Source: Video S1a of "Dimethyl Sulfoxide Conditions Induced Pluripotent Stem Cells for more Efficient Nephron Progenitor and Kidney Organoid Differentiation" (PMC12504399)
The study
The authors give human induced pluripotent stem cells (hiPSCs) a low dose of dimethyl sulfoxide (DMSO; 1% or 2%) or none for 24 h before starting kidney organoid differentiation, and compare the cells and their later differentiation.

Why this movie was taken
It is the no-DMSO control of a three-movie set (none, 1%, 2%). The cells are the LUMC hiPSC line carrying a GFP transgene (EF1 promoter), grown as colonies on Geltrex in mTeSR Plus medium. Green marks the GFP-expressing cells and so outlines the colonies; it does not report pluripotency or signalling. The supplement calls the movie brightfield, but the frames show green fluorescence. Single panel, widefield live imaging at 37 °C. Stated timing is one image every 20 min over 24 h, but the file has only 36 frames, so the real time per frame is uncertain. No clock or scale bar visible.

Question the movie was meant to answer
What happens to the number, size and outline of the colonies over the imaging period without DMSO?

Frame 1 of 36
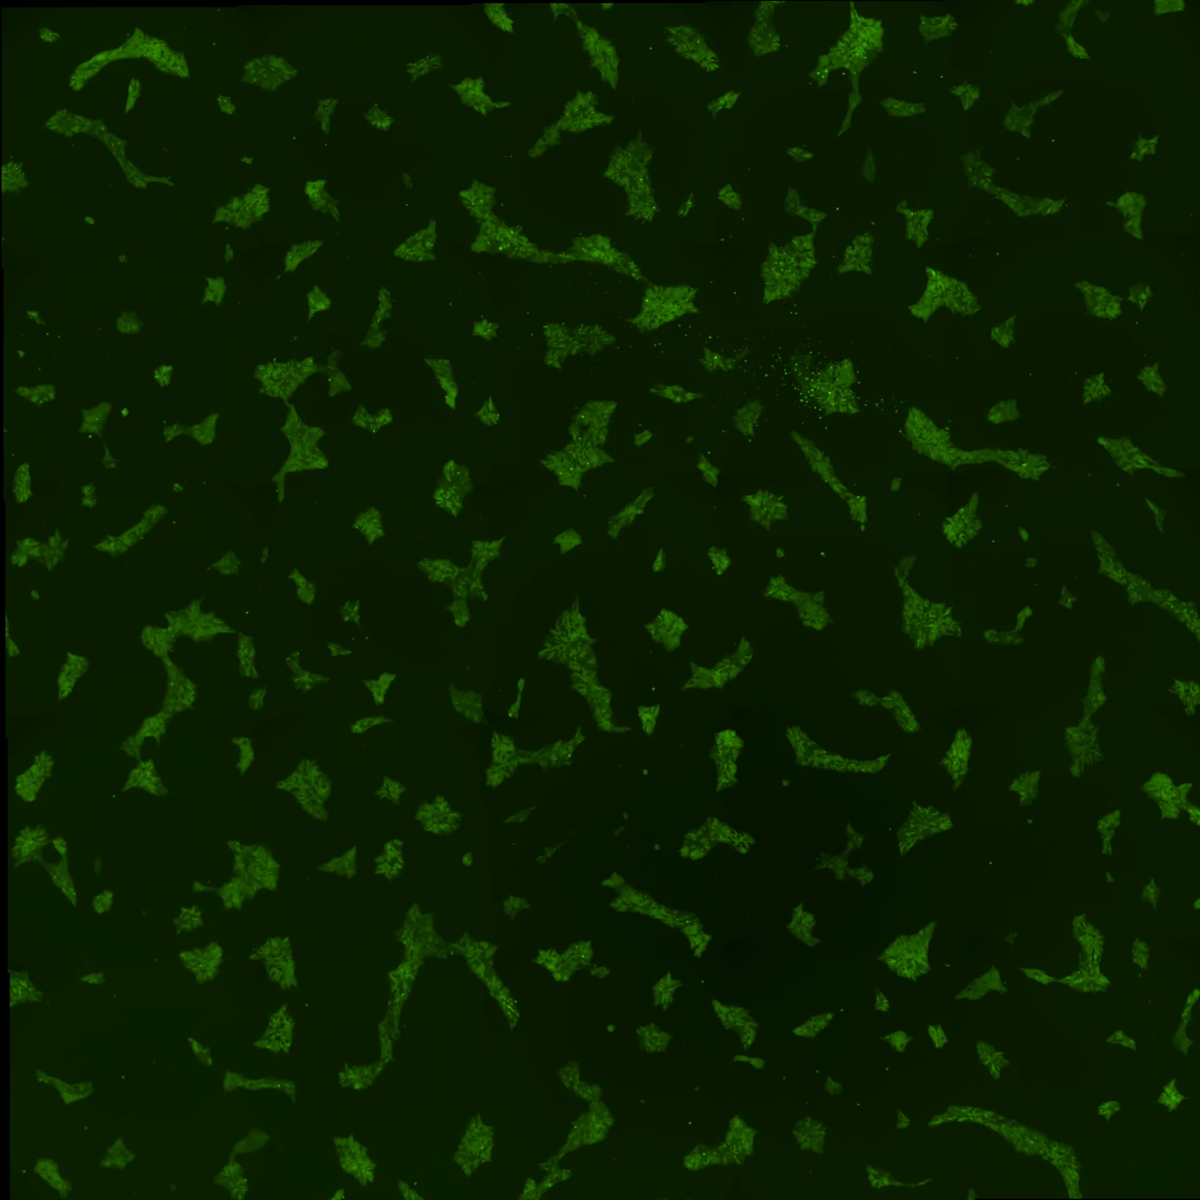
Human iPSCs grow as flat epithelial islands. In such cells, E-cadherin junctions hold neighbours together, while integrins anchor them to the laminin-rich Geltrex and let edge cells push out lamellipodia. An island therefore enlarges by division, which in hiPSCs typically takes about a day, and by spreading. Actomyosin tension along its rim tends to smooth the outline, and islands that touch can fuse through new junctions, so colony number can fall without any cell dying. This likely no-DMSO control sets the baseline for these processes, against which DMSO effects on growth, adhesion and survival can be judged. GFP driven by EF1 marks the cells themselves, not their pluripotency.

At the start, the culture is well attached but far from confluent: well over a hundred separate islands, from a few cells to large sheets, leave most of the matrix bare. Many have angular, spiky edges with elongated cells visible inside, which fits adherent, spread cells whose rims are not yet under strong, even tension. Long, curved or dumbbell-shaped islands joined by narrow necks probably arose when neighbouring clumps merged, although stretching of one clump could look similar. Small bright specks scattered around one colony are probably rounded, dying cells or debris; most other islands look intact.

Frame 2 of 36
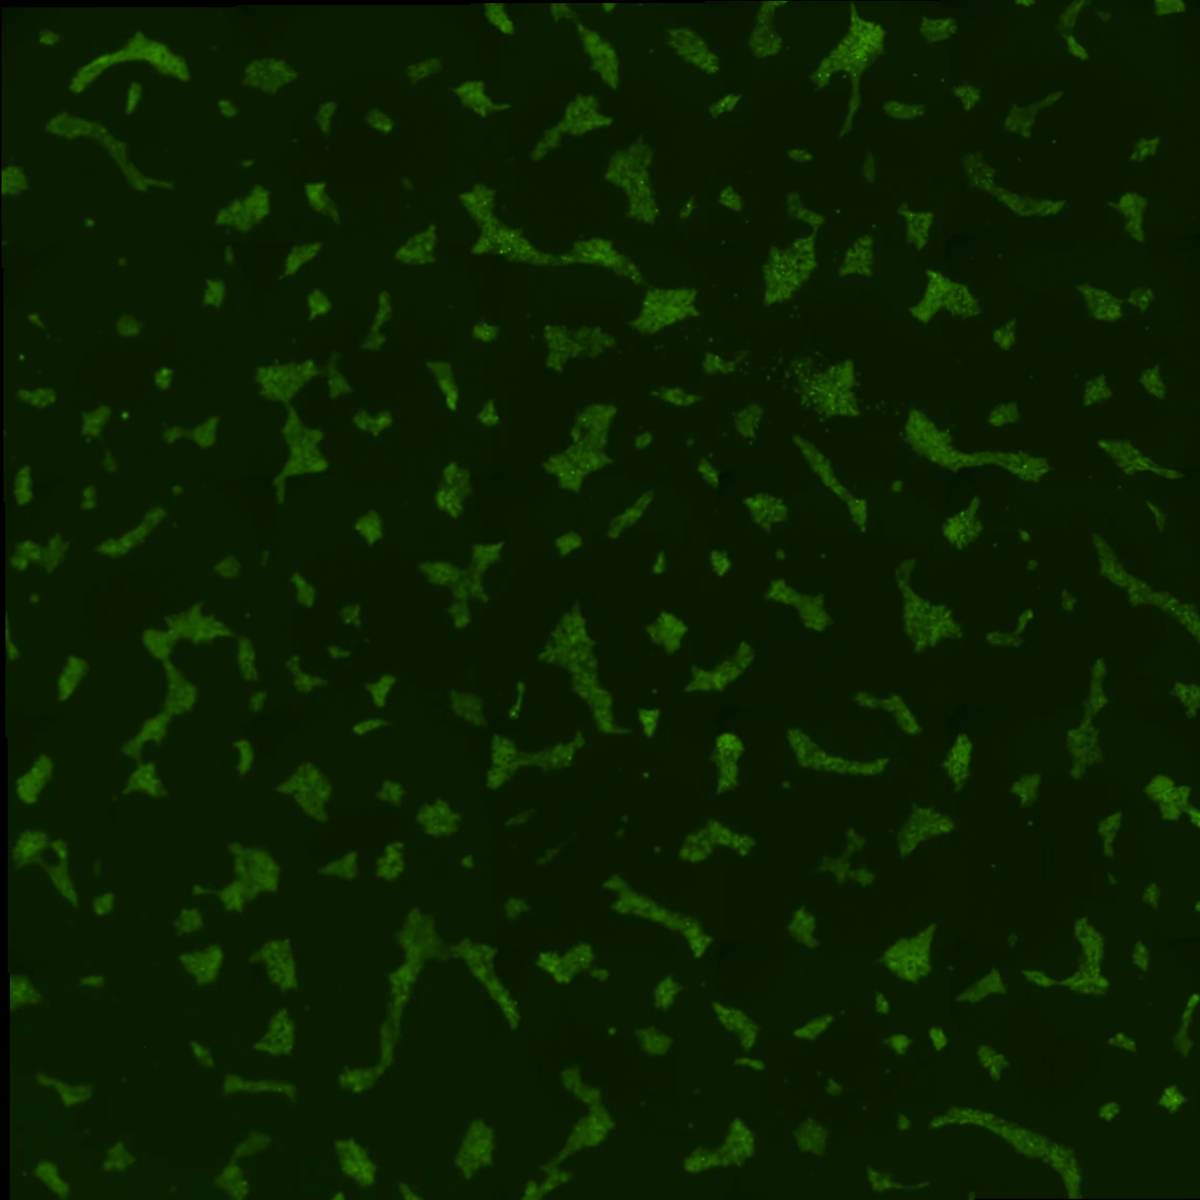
The islands hold their ground but draw in slightly: nearly all keep their position, general form and neighbours, and I see no clear fusion or loss of a colony, while the typical island loses about 3% of its area and a little of its total GFP signal. Such stability fits cells already anchored to Geltrex and joined to one another, and the small loss may be edge cells briefly withdrawing protrusions, perhaps after handling, although softer focus could contribute. One frame interval is also probably short compared with the roughly one-day cell cycle typical of hiPSCs, so measurable growth would not be expected yet.

Many small islands appear to lose their fine spikes, but the elongated cells inside also blur across the whole culture. Defocus could produce essentially all of that smoothing, so it is not evidence that the islands are rounding up. Fewer specks are visible around the debris-strewn colony. Some may have drifted away, but blur would hide them too, and the colony itself remains attached.

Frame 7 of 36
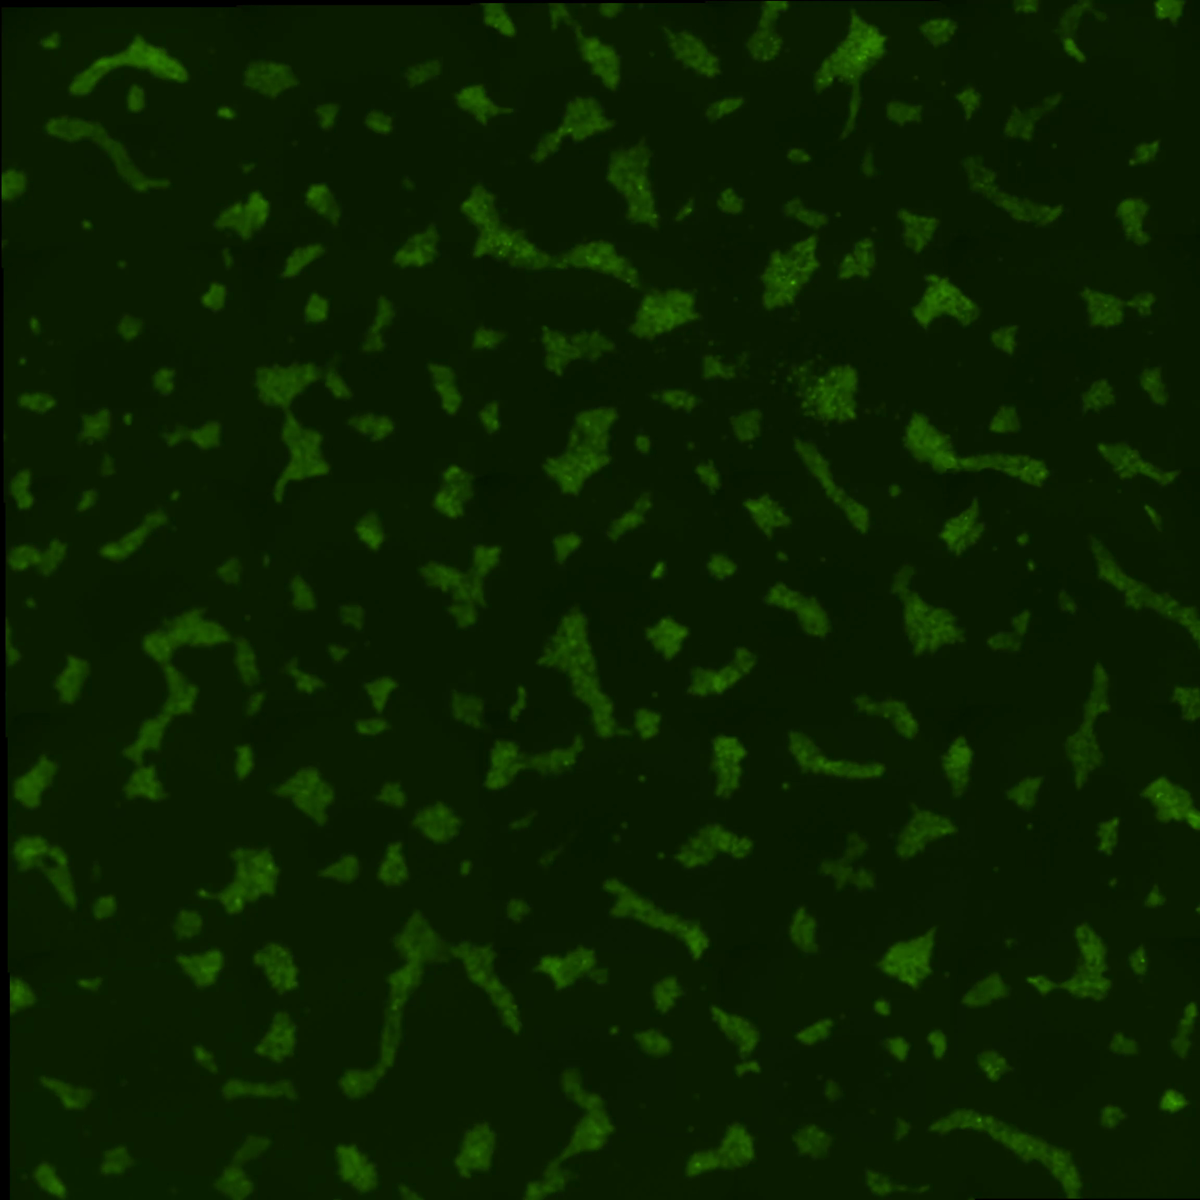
The islands begin to spread again while remodelling in place: after the slight early retraction the typical island gains about 10% in area by now, as edge cells extend over bare matrix. Several narrow or crescent-shaped islands become broader and blockier, as expected if cells spread sideways and rim tension shortens long edges. One lobed island near the culture's right margin fills its notch. Outlines become rounder overall, and part of this occurs between views of similar sharpness, so it is probably real.

Contacts seem to change in both directions. Two neighbouring islands now appear linked by a thin bridge, probably an early cell-cell contact. Elsewhere a slender neck to a large island has parted, leaving a small separate piece, perhaps because its cells retracted. Most other necks hold, so colony number is roughly unchanged.

The debris around one colony and the spiky edges reappeared during a brief sharper view, then blurred again; this supports focus, rather than drift, as the main reason the specks seemed to fade. That colony remains attached, with no clear spread of cell death.

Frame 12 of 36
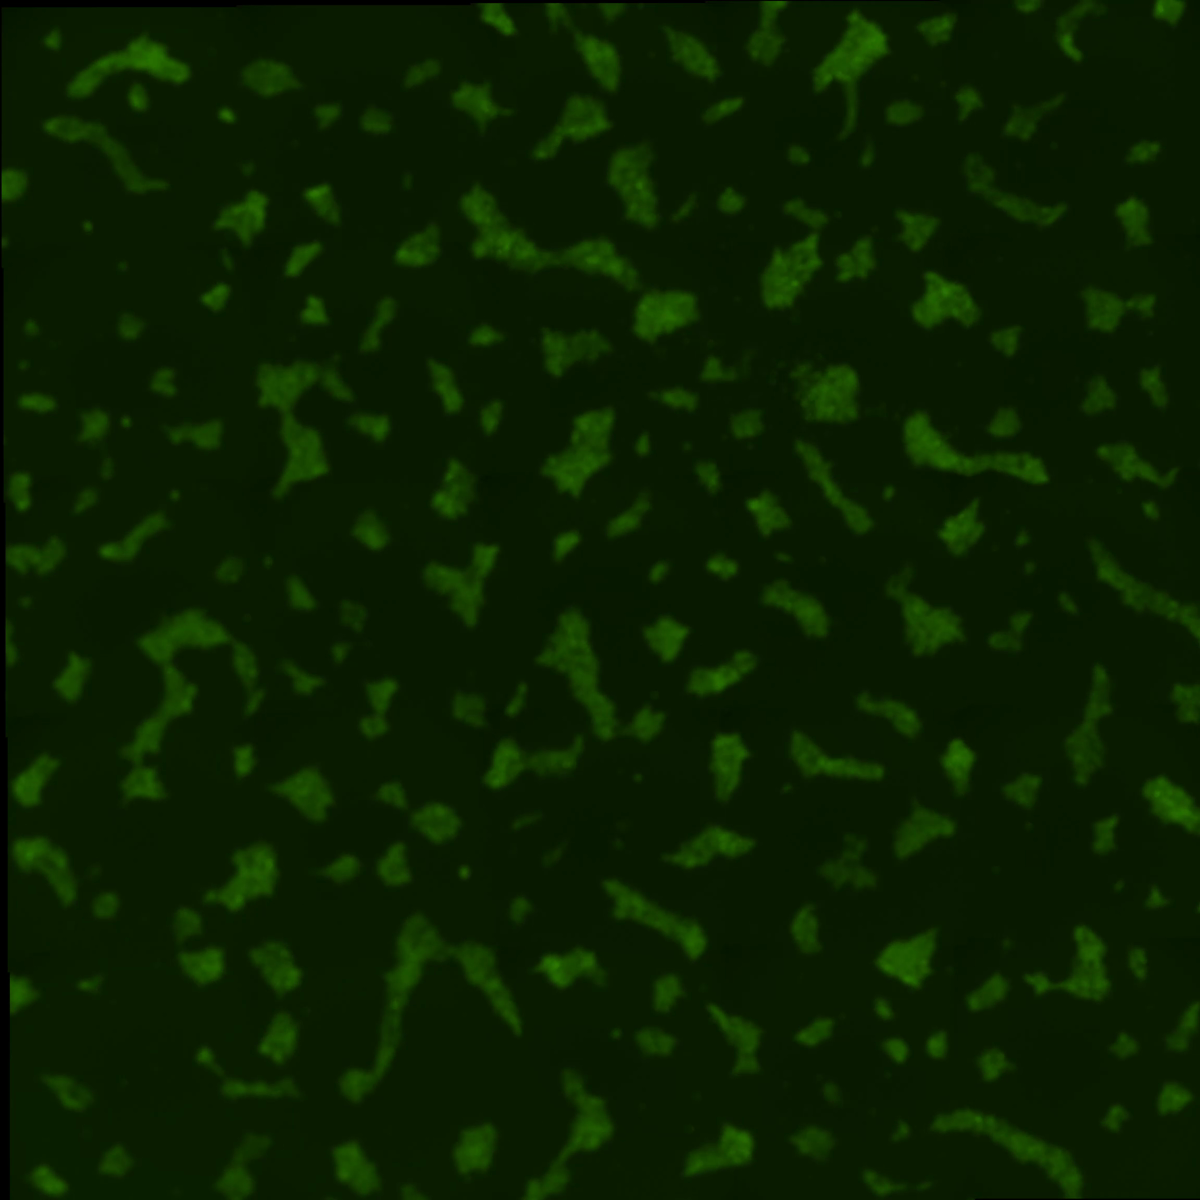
The islands keep spreading and begin to coalesce, so contact gains now seem to outpace losses and colony number drops slightly. Edge cells that reach one another across bare matrix can form E-cadherin junctions, joining two rims into one. In the lower part of the culture, a small satellite becomes broadly joined to the tapered island above it; left of centre, a flattened island rounds up and meets the triangular one above. A few other close neighbours are linked by thinner bridges, but defocus in the later frames could close narrow gaps, so those contacts are less certain.

Remodelling continues within islands: one at the left margin closes the hole in its sheet, a Y-shaped one fills in its ragged arms, a crescent thickens, and one large island's trailing tail shortens. This fits edge spreading combined with rim tension. Most islands stay put, yet the typical one gains about another 10% in area, more than blur should add, and total GFP rises by about as much. Local spreading, probably helped by proliferation, therefore brings neighbours together without much migration. The debris-strewn colony remains attached; its fading specks follow the focus loss and do not show clearance.

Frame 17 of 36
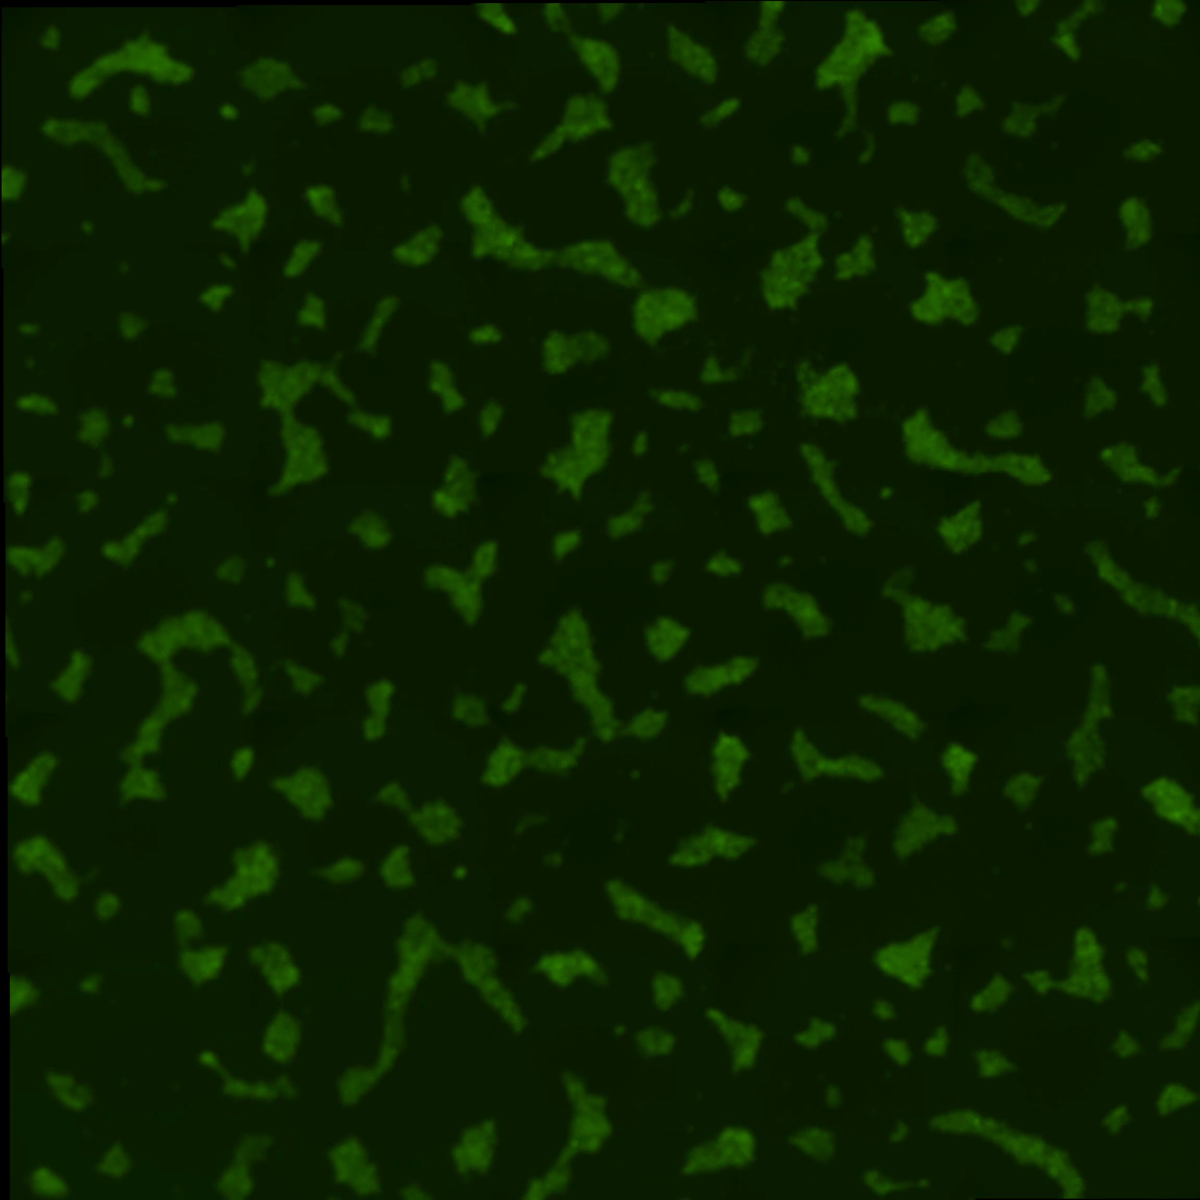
Islands continue to coalesce, and early contacts are maturing into shared tissue. The pair left of centre that had just met is now a single spindle with its waist nearly gone, as expected if the junction widens and rim tension pulls the notch outward. New links form by reaching: one arm of a branched colony in the upper left extends to its small neighbour, and a satellite left of and below centre stretches a neck to the larger island beside it. The small piece that had parted from a big upper colony touches it again, so that separation was temporary. Since both ends of this interval are similarly soft in focus, blur alone is unlikely to explain them.

Outlines also simplify as a dumbbell fills into a wedge and a crescent straightens. The typical island barely widens over this interval, yet total GFP rises by about 8%, so cells may be packing more densely or thickening the islands. Colony number falls through fusion, with no sizeable island lost. The debris-strewn colony persists; in a view as sharp as earlier ones fewer specks surround it, so some have probably detached or been taken up.

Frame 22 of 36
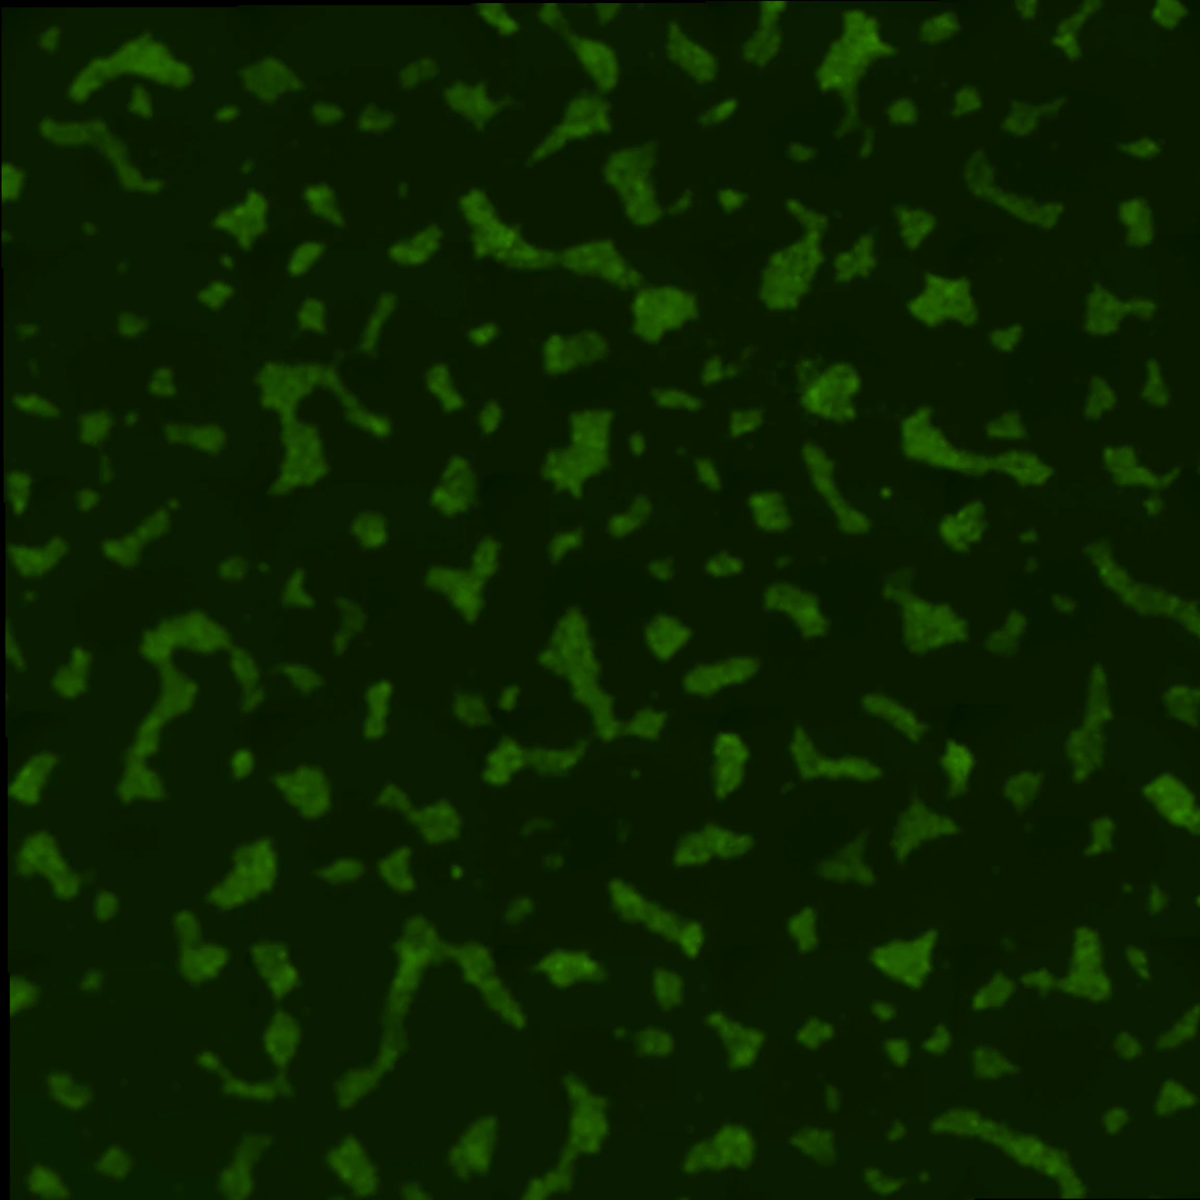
Fusion continues, now by stringing islands together. In the lower left, the cells of two neighbouring islands have reached across bare matrix to form a thin bridge, and the lower one also touches the end of the curved island beneath it, making a three-part chain. In the upper middle, the tip of one sizeable island meets the broad top of the next. These narrow contacts are new and may not hold. Older ones are consolidating: just above the chain, a small upper lobe and its neighbour now form one boot-shaped island, and the upper-left colony's arm runs smoothly into its former satellite. Focus is similarly soft at both ends of the interval, so blur is unlikely to explain all of this.

Several islands take on star or triangle shapes with pointed corners and inward-curving sides, probably because integrin adhesions pin the corners while actomyosin tension pulls the free edges between them. Islands are therefore simplifying without simply rounding up. Most keep their position and spread slowly, gaining a few per cent in area while total GFP rises by about 8%, which suggests the cell mass is growing faster than its footprint. I see no clear loss of a sizeable colony. The debris-strewn colony looks somewhat rounder but remains attached.

